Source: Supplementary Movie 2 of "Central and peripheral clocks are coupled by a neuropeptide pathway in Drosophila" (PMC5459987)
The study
The authors ask how the brain clock and a clock in the prothoracic gland, which makes the steroid hormone ecdysone, together time adult emergence. They test whether PDF-producing clock neurons signal to PTTH-producing neurons, which project to the gland.

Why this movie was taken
It is an optogenetic test of that possible link in a brain dissected from a pharate adult (just before emergence) and kept in saline. PTTH neurons express the calcium sensor GCaMP6m (green, brighter when calcium rises). PDF neurons express the light-gated channel ChR2-XXL through the separate LexA system, so blue light should activate them. An opening title card gives the genotype. Single-panel widefield fluorescence view, 475 nm excitation, one image every 2 s, 1202 s in total. One-minute 475 nm pulses were given after 300 s (7530 µW/cm2) and after 780 s (14280 µW/cm2, stronger); the methods say imaging was paused for the first pulse. The paper measured signal over PTTH cell bodies. No scale bar or printed clock in the frames shown.

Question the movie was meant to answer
Does the calcium signal in PTTH neurons differ before and after the light pulses, and if so, how?

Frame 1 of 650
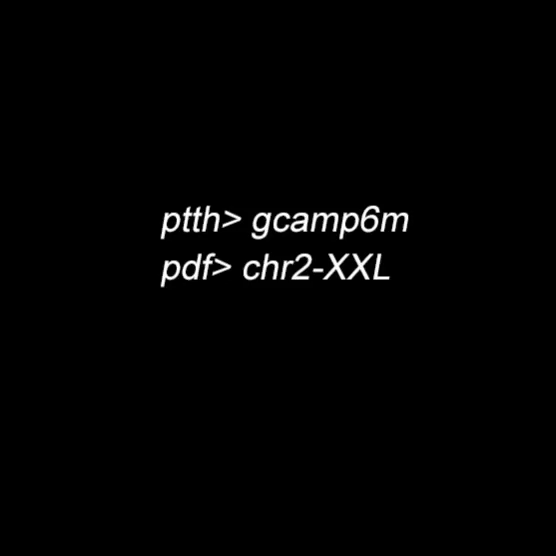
The system is a relay that carries time of day from the brain clock to a steroid gland. In flies, the small ventrolateral clock neurons make both the peptide PDF and short neuropeptide F, and their axons run to the dorsal brain; the large ventrolateral neurons and a few non-clock cells also make PDF (PMC6592559), so a PDF driver probably reaches more than the small cells. There they could reach the PTTH neurons, two large neurosecretory cells per hemisphere whose axons leave the brain for the prothoracic gland. PTTH released there activates the receptor Torso and, through ERK signalling, influences ecdysone production (PMC3181225) and the gland's own clock, which helps confine emergence to a daily window.

The experiment drives the first cell and listens to the second: light opens ChR2-XXL and depolarises PDF neurons, while GCaMP6m reports calcium in PTTH neurons. A rise would suggest excitation and a fall inhibition, through peptides or intermediate neurons, since the test alone cannot prove direct contact. ChR2-XXL is very light-sensitive and closes slowly, so the 475 nm imaging light may already partly activate PDF neurons, and bleaching could mimic a slow fall.

For now no cell is visible: the frame shows only the genotype, ptth> gcamp6m with pdf> chr2-XXL, so the resting calcium of the PTTH neurons is still unknown.

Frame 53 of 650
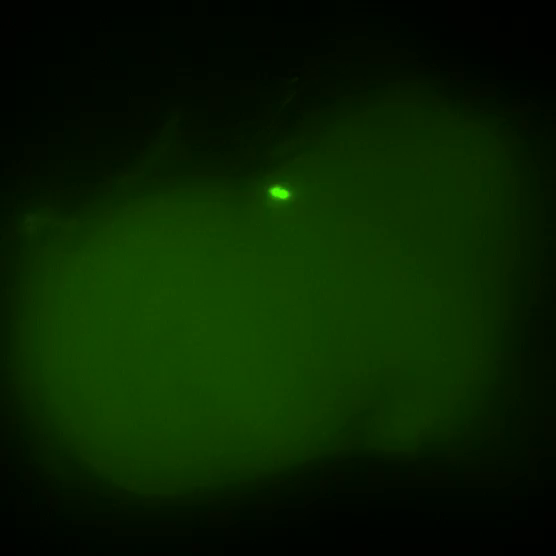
The PTTH neurons are now visible in what is probably their baseline state, before the first pulse. A compact, two-lobed source at the brain's edge, in the notch between two large lobes of tissue, most likely represents the two adjoining cell bodies of one hemisphere's pair. The opposite pair is not evident and may be out of focus or hidden. Brightness alone does not show that these cells are firing: GCaMP6m fluoresces somewhat at resting calcium, and strong ptth-driven expression would also make them bright. Their centres look close to saturated in this display, so a rise could be harder to see than a fall.

The faint glow of the surrounding brain is probably autofluorescence and scattered light. The PDF neurons cannot be identified, so their activation must be inferred from the light. No PTTH axon is traceable, so this view reports calcium at the somata, not hormone release. With one image of the cells, no calcium change can yet be judged.

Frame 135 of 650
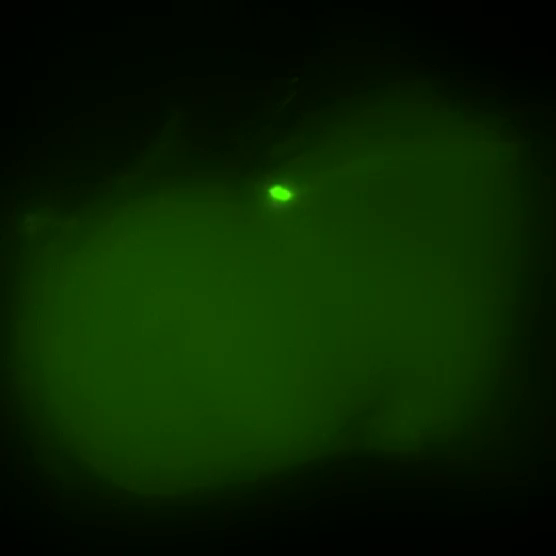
The PTTH neurons probably gain calcium as imaging begins, well before the first pulse. The title lasts 52 frames, so the cells were first seen at the very start of recording. GCaMP6m brightens by at least a third within about 35 s, spreading the two somata into one larger saturated patch with a stronger halo, then stays near that level with swings over tens of seconds. The surrounding brain changes by only about 1%, arguing against brighter illumination, though a focus shift remains possible.

One guess is that the 475 nm imaging light opens ChR2-XXL in PDF neurons, whose output then excites the PTTH cells. Against it, PTTH neurons in a companion recording without any ChR2-XXL also brighten, more modestly, within the first seconds of imaging. Spontaneous activity or a response to dissection or to light itself could therefore suffice. If real, the rise makes the baseline partly stimulated.

A faint, variable band now arcs from the somata into the adjacent lobe. It is probably a PTTH neurite, so my earlier statement that no process was traceable needs softening.

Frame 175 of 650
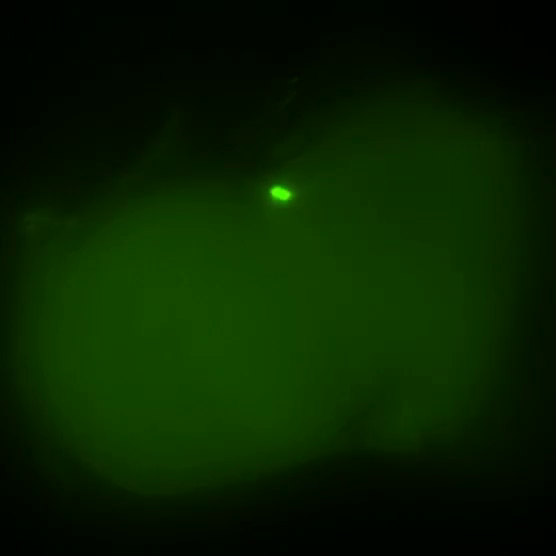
The PTTH neurons keep fluctuating in calcium around their raised baseline and ease toward its low side, with no excursion beyond the earlier swings. GCaMP6m dips, partly recovers over about half a minute and dips again, ending about 10% lower than it began this stretch: the saturated patch over the two somata shrinks, widens and ends smaller, with the cleft between the cells showing again. The surrounding brain stays steady, so neither dimmer light nor simple bleaching explains the recovery. With 300 s now essentially elapsed, the first pulse should be imminent.

The faint band in the adjacent lobe brightens and fades with the somata throughout the baseline. This favours a PTTH neurite sharing the somatic calcium changes, although small focus shifts could produce the same pairing.

In other neurosecretory cells, slow waves like this often come from bursts of firing. Here they are probably intrinsic, since a companion brain without ChR2-XXL shows similar swings, although PDF neurons partly activated by the imaging light could add to them. A response to the pulse must exceed these swings or outlast them, and also exceed this small downward drift.

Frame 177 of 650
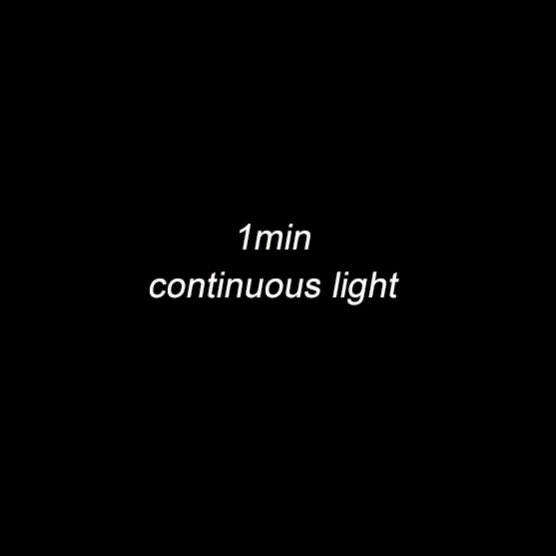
The PDF neurons are now presumably being driven hard, while the PTTH neurons go unobserved: a card announcing one minute of continuous light replaces the view, fitting the imaging pause, so nothing here shows how PTTH calcium behaves during the pulse. About 124 frames of imaging preceded it; if they span the 300 s baseline, each movie frame stands for roughly 2.4 s. The early GCaMP6m rise therefore belongs to the first half-minute of recording, not to the pulse.

Underneath, blue light should hold ChR2-XXL open, depolarise PDF neurons and bring in calcium that triggers peptide release. In other work, PDF receptors mostly raise cAMP, whereas the short neuropeptide F receptor can couple to either stimulatory or inhibitory G proteins (PMC6592559), so the effect on PTTH cells could go either way. A brief response could be missed entirely. Because this channel closes over a minute or more and peptide signalling can be slow, a lasting effect should remain visible when the cells return. The comparison is the fluctuating, still bright somata just before this card.

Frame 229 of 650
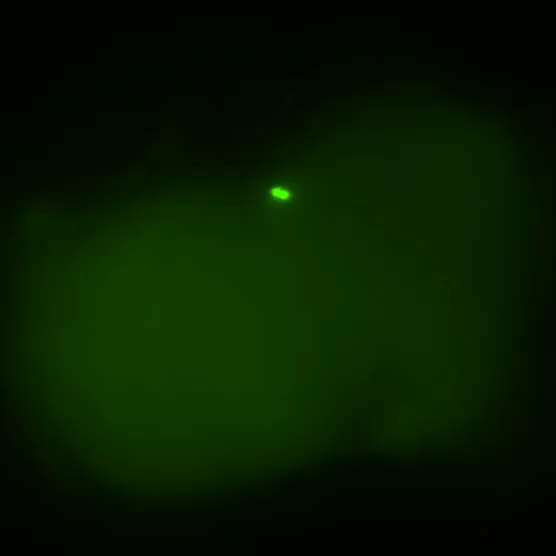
The PTTH neurons come out of the first pulse without a clear calcium response yet. This is the first image after the light, so the cells are seen within seconds of the pulse. GCaMP6m still saturates the centres of both somata, with the notch between the two cells visible and a tighter halo, and the neurite-like band in the adjacent lobe is hardly evident. Their signal above background is about 16% lower than just before the light, but the surrounding brain has dimmed by much the same fraction. A similar joint dimming follows the same pulse in a companion brain lacking the PDF driver, so this step is more likely bleaching by the intense light than inhibition.

ChR2-XXL closes slowly, so PDF neurons are probably still depolarised, yet any output from them is not visibly holding PTTH calcium above or far below baseline. A brief response could have come and gone unseen, saturation could hide a modest change, and a slow peptide effect may only be starting. The imaging light may also have engaged the pathway beforehand, leaving less room for the pulse to add. One post-pulse view cannot show a trend.

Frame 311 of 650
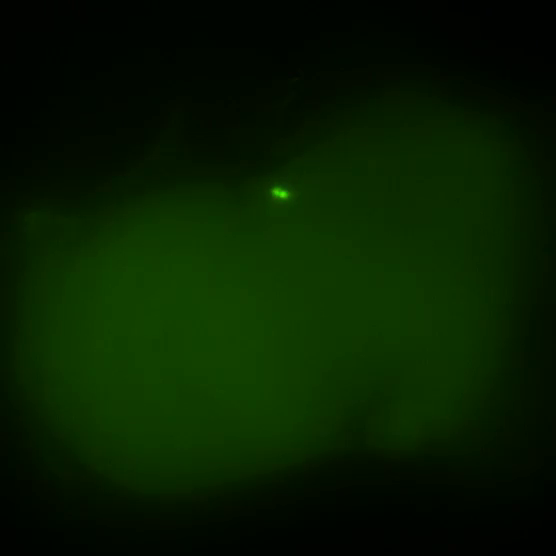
The PTTH neurons lose calcium over the 3.3 minutes after the pulse, the first sustained fall in this movie. GCaMP6m drops by about a quarter within 25 s and to roughly half by two and a half minutes, well below the pre-pulse dips, leaving two separate, mostly unsaturated somata, one dimmer than its partner.

Brief calcium transients interrupt the fall. One comes about a minute after the light; a larger one, two minutes later, lifts both somata within some 25 s, proportionally more in the dimmer cell, and is still subsiding now. The cells can thus still fire or admit calcium, and simple GCaMP6m bleaching cannot explain such reversals.

The surrounding brain slowly brightens while the somata dim, arguing against weaker illumination, and the somata stay sharp, arguing against lost focus. In the companion brain without the PDF driver, PTTH neurons do not decline in the minutes after the same pulse. That favours slow inhibition downstream of PDF neurons still depolarised by ChR2-XXL. Short neuropeptide F is the leading candidate: bath-applied in another companion brain, it dims PTTH GCaMP6m within a minute. One brain of each kind still leaves room for spontaneous quieting.

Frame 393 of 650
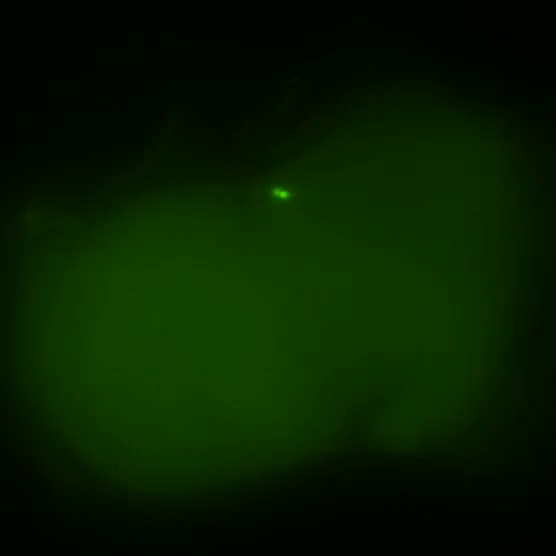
The PTTH neurons settle into a low-calcium state, broken by one clear transient, nearly seven minutes after the first pulse. GCaMP6m finishes falling from the previous transient within about half a minute, then holds near half its level just after the light. About four minutes in from there is no further slide: instead, roughly five and a half minutes after the pulse, both somata brighten together by about a third over some 15 s and return to the plateau in about half a minute. The dimmer soma now sits clearly below its partner. The surrounding brain brightens only slightly.

The transient shows that these cells can still raise calcium and are not simply bleached or dying. Both cells join it, somewhat more strongly in the brighter one, so they probably share input or are coupled, while each keeps its own excitability or expression level. A slight defocus of the dimmer soma could contribute to the difference.

ChR2-XXL left in darkness should have largely closed by now, so lasting inhibition would need either continued drive from the imaging light or prolonged peptide signalling. Spontaneous rundown could also give a plateau, though the companion brain without the PDF driver shows none. This low, unsaturated level leaves room to see a rise, making it a better baseline for the second, stronger pulse.

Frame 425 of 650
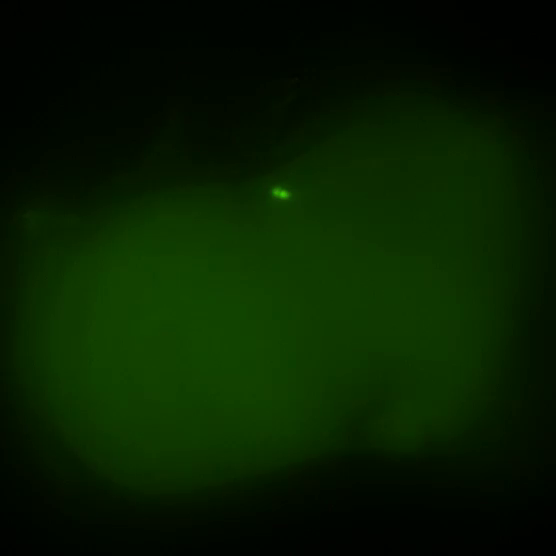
The PTTH neurons remain in their low-calcium state, with no rise or fall clearly larger than their ongoing fluctuations over about 80 s of recording. GCaMP6m eases slightly in the brighter soma, while its partner holds, so the two cells end more alike. That weakens my earlier reading that their difference showed separate excitability or input; small fluctuations in one cell or a focus change could explain it. No transient like the earlier ones occurs in this short stretch.

Both cells stay unsaturated and well below their level before the first pulse. A low plateau fits resting calcium after activity subsided, or continued inhibition downstream of PDF neurons, with some bleaching possible in either case.

The view has run without a break since the first pulse, for close to 480 s, so the PDF neurons have not yet been driven again and the second, stronger pulse is due now. This steadiness is therefore the pre-pulse baseline, not a failed response.

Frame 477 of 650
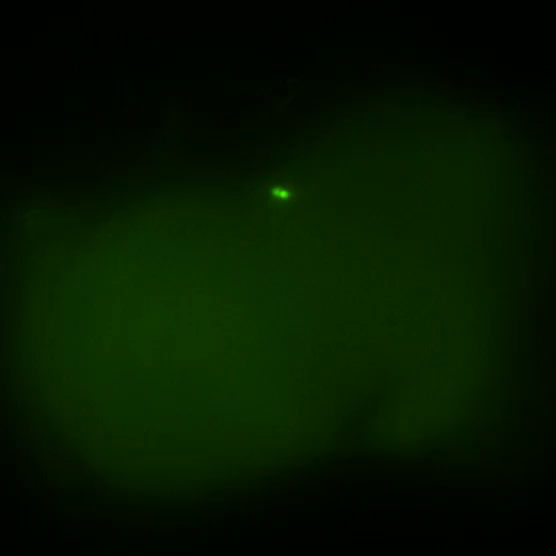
The PTTH neurons emerge from the second, stronger pulse with more calcium than just before it. This is the first image after the light card. GCaMP6m above background is about 28% higher than before the pulse, in both somata and most in the already brighter one, although both remain well below their state before the first pulse.

The surrounding brain has dimmed by about 23%, as it did after the first pulse, which fits bleaching by the intense light. Bleaching or weaker illumination would dim the neurons too: in the companion brain without the PDF driver, somata and tissue dim together after this pulse. The gain here runs against that, so the true calcium rise is probably larger than it looks, unless contrast or focus changed.

ChR2-XXL should still be largely open, so modest excitation downstream of PDF neurons is possible. Yet the rise is no larger than the spontaneous transients of the preceding minutes, and chance capture of one would look the same. The response during the light is unseen. Since the fall after the first pulse developed over minutes, the coming minutes will test whether it recurs.

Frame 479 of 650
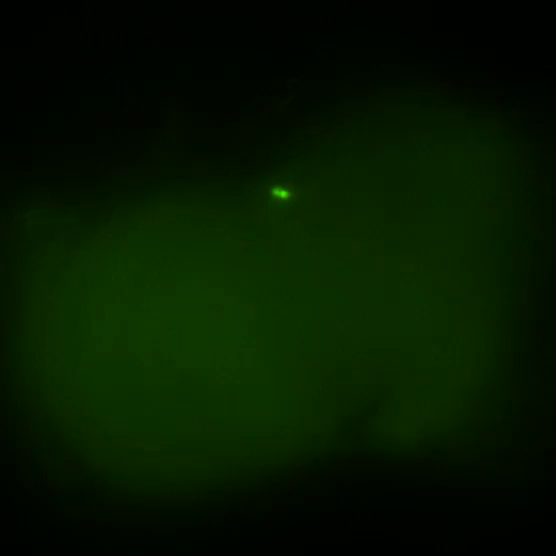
The PTTH neurons begin to ease from their post-pulse level, by only about 4% over these five seconds. GCaMP6m stays moderately bright in both somata, with the same cell brighter. The gain seen after the second pulse therefore does not build; so small a step could be ordinary flicker or the tail of a transient, and it is too short to reveal a slow peptide effect.

The surrounding brain regains 2-3% but stays more than 20% dimmer than before the pulse. A small fast recovery on top of a lasting loss is also seen after the same pulse in the companion brain without the PDF driver, so it probably reflects partly reversible bleaching of the tissue rather than anything the PTTH cells do.

PDF neurons are probably still depolarised through slowly closing ChR2-XXL, but no PTTH response to that can yet be claimed.

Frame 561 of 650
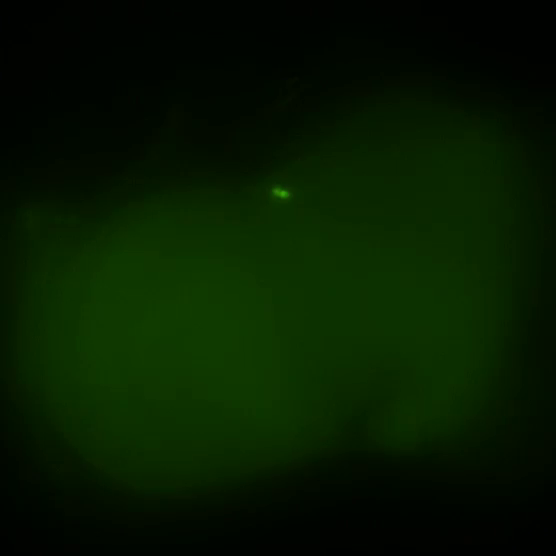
The PTTH neurons lose calcium again after the second pulse, so the fall seen after the first one recurs, smaller and from a lower start. GCaMP6m drops by about a fifth in the first half-minute and by more than a third within two minutes, then runs nearly level for the rest of this three-and-a-half-minute stretch. Both somata dim by about the same fraction, the same one remaining brighter, and the gain seen after the pulse is lost: the cells end about a fifth below their pre-pulse level. Bleaching during the pulse probably accounts for much of that last deficit. No transient interrupts this fall, unlike the first.

The cells stay well defined while the surrounding brain slowly brightens, so weaker illumination cannot explain the decline.

Two falls, each after a pulse, fit slow inhibition downstream of PDF neurons better than one did, and the companion brain without the PDF driver shows neither; there the PTTH cells keep fluctuating. The early drop could also include a brief excitation or spontaneous transient subsiding, since GCaMP6m itself releases calcium within seconds and sensor lag is not enough.

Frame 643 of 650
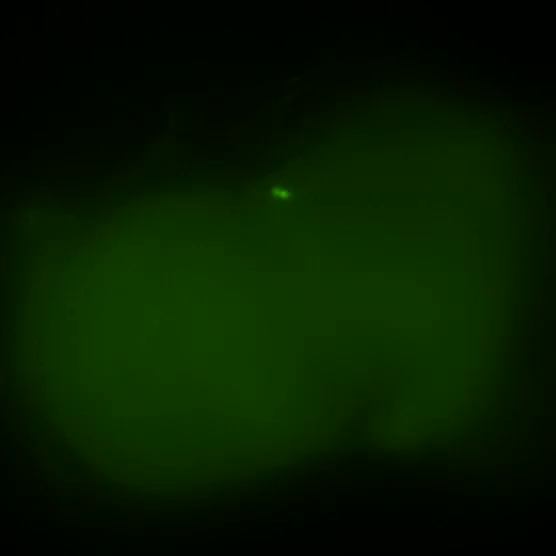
The PTTH neurons settle into a low, quiet calcium plateau, with no recovery toward their level before the first pulse. Over 3.3 more minutes, GCaMP6m above background drifts down by some 5-10% in both somata, while the tissue glow around them rises slightly. No transient appears, although the cells produced clear ones every two to two and a half minutes after the first pulse. Video compression smooths small changes here, but a transient of the earlier size should have shown.

The slow drift could be mild bleaching or calcium still falling. ChR2-XXL should have largely closed several minutes after the pulse, so sustained inhibition would require lasting peptide signalling or PDF neurons still driven by the imaging light. Cells that had simply quieted to rest would look the same here.

Overall, PTTH calcium is lower after the pulses than before, most of the loss followed the first, and spontaneous transients have ceased. In the companion brain without the PDF driver the same light leaves the somata bright and fluctuating, so light alone does not readily explain the loss. This is compatible with inhibition downstream of PDF neurons, though one brain of each kind cannot establish it.

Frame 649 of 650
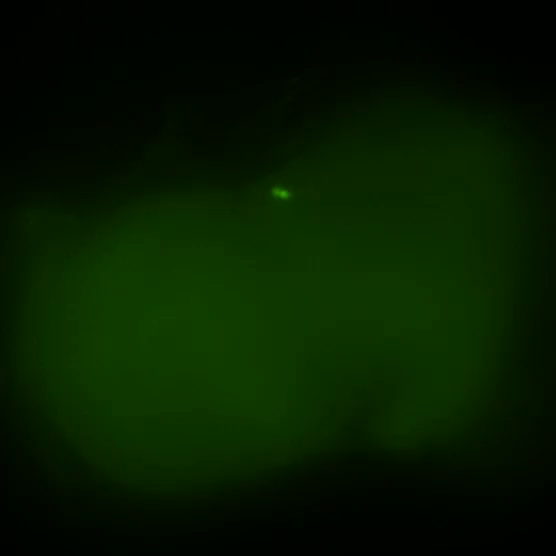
The PTTH neurons show no visible calcium change over these last 15 seconds or so. GCaMP6m stays moderate in both somata, one still brighter than its partner, and the surrounding brain is just as steady. The recording therefore ends on the low plateau, with no late recovery, transient or delayed rise.

So short a stretch adds little to the question of cause. It cannot separate lasting inhibition downstream of PDF neurons from cells that have gone quiet by themselves. A longer recovery in darkness might tell these apart. The same light given to a companion brain lacking the PDF driver leaves its PTTH neurons bright and fluctuating at the end, which makes bleaching by the pulses alone an unlikely explanation for the quiet seen here. Somatic calcium also does not show whether PTTH release at the prothoracic gland changed.

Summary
PDF clock neurons in the brain are proposed to pass time of day to PTTH neurons, whose hormone acts on the ecdysone-making prothoracic gland. Here light opens ChR2-XXL in PDF neurons while GCaMP6m reports calcium in two PTTH somata, probably one hemisphere's pair. Times below are recording times from frame counts, about 2.4 s per frame, excluding the hidden light minutes.

During the first 300 s the PTTH cells brighten to saturation within about 35 s, then fluctuate. The first pulse itself is unseen. Seconds after it the cells are still bright, dimmed only as much as the tissue around them. Calcium then falls by about half, reaching a low plateau by about 520 s, with transients near 370, 485 and 635 s. Just after the second pulse (780 s) both somata are about 28% brighter than before it, then dim together over two minutes and stay low, without transients, until 1202 s. No lasting rise follows either pulse.

Slow peptide inhibition downstream of PDF neurons fits. A review of this circuit attributes the signal to short neuropeptide F, not PDF itself (PMC5885757). PDF neuron activity and hormone release were not observed.

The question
PTTH calcium does differ: it is lower and quieter after the pulses than before, and most of the loss follows the first. Frame 175 shows saturated somata before light, while frame 393 shows two separate, dimmer ones under tissue glow only about 8% lower. The fall after the second pulse, from frame 477 to about 527, is smaller, and much of the deficit below the level just before that pulse may be bleaching.

Each pulse dims the tissue at once by about 17-23%, and a companion brain lacking the PDF driver shows the same kind of step in cells and tissue. That brain does not show the slow decline: its PTTH somata stay bright and keep fluctuating. Light and bleaching alone therefore explain the steps but not the progressive fall. The delay still matters, because frame 229, the first image after the pulse, is bright. Responses during the pulses are hidden, saturation conceals the full size of the first fall, and one brain of each kind cannot exclude spontaneous quieting.

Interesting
First, spontaneous PTTH calcium swings change character. They run over tens of seconds before the first pulse (frames 135–175), become isolated transients two to two and a half minutes apart after it, and are absent for the seven minutes after the second. In a companion brain, bath-applied short neuropeptide F likewise lowers PTTH calcium and stops the swings. I am fairly confident of the pattern, less so that PDF neurons cause it. Blocking short neuropeptide F reception in PTTH neurons while repeating the pulses would test this.

Second, calcium is higher just after the second pulse although the tissue is dimmer. The cells may be briefly excited before being inhibited, or a spontaneous transient may have been caught. My confidence is low. Imaging through the pulse with a red calcium sensor would tell.

Third, the large transients appear in both somata, yet unequally: the one near 485 s is proportionally larger in the dimmer cell, the one near 635 s in the brighter cell. Shared input or coupling with different excitability is possible. Near-saturation and focus could contribute. Unsaturated volumetric imaging with a calcium-insensitive reference, plus paired recordings, would test it.

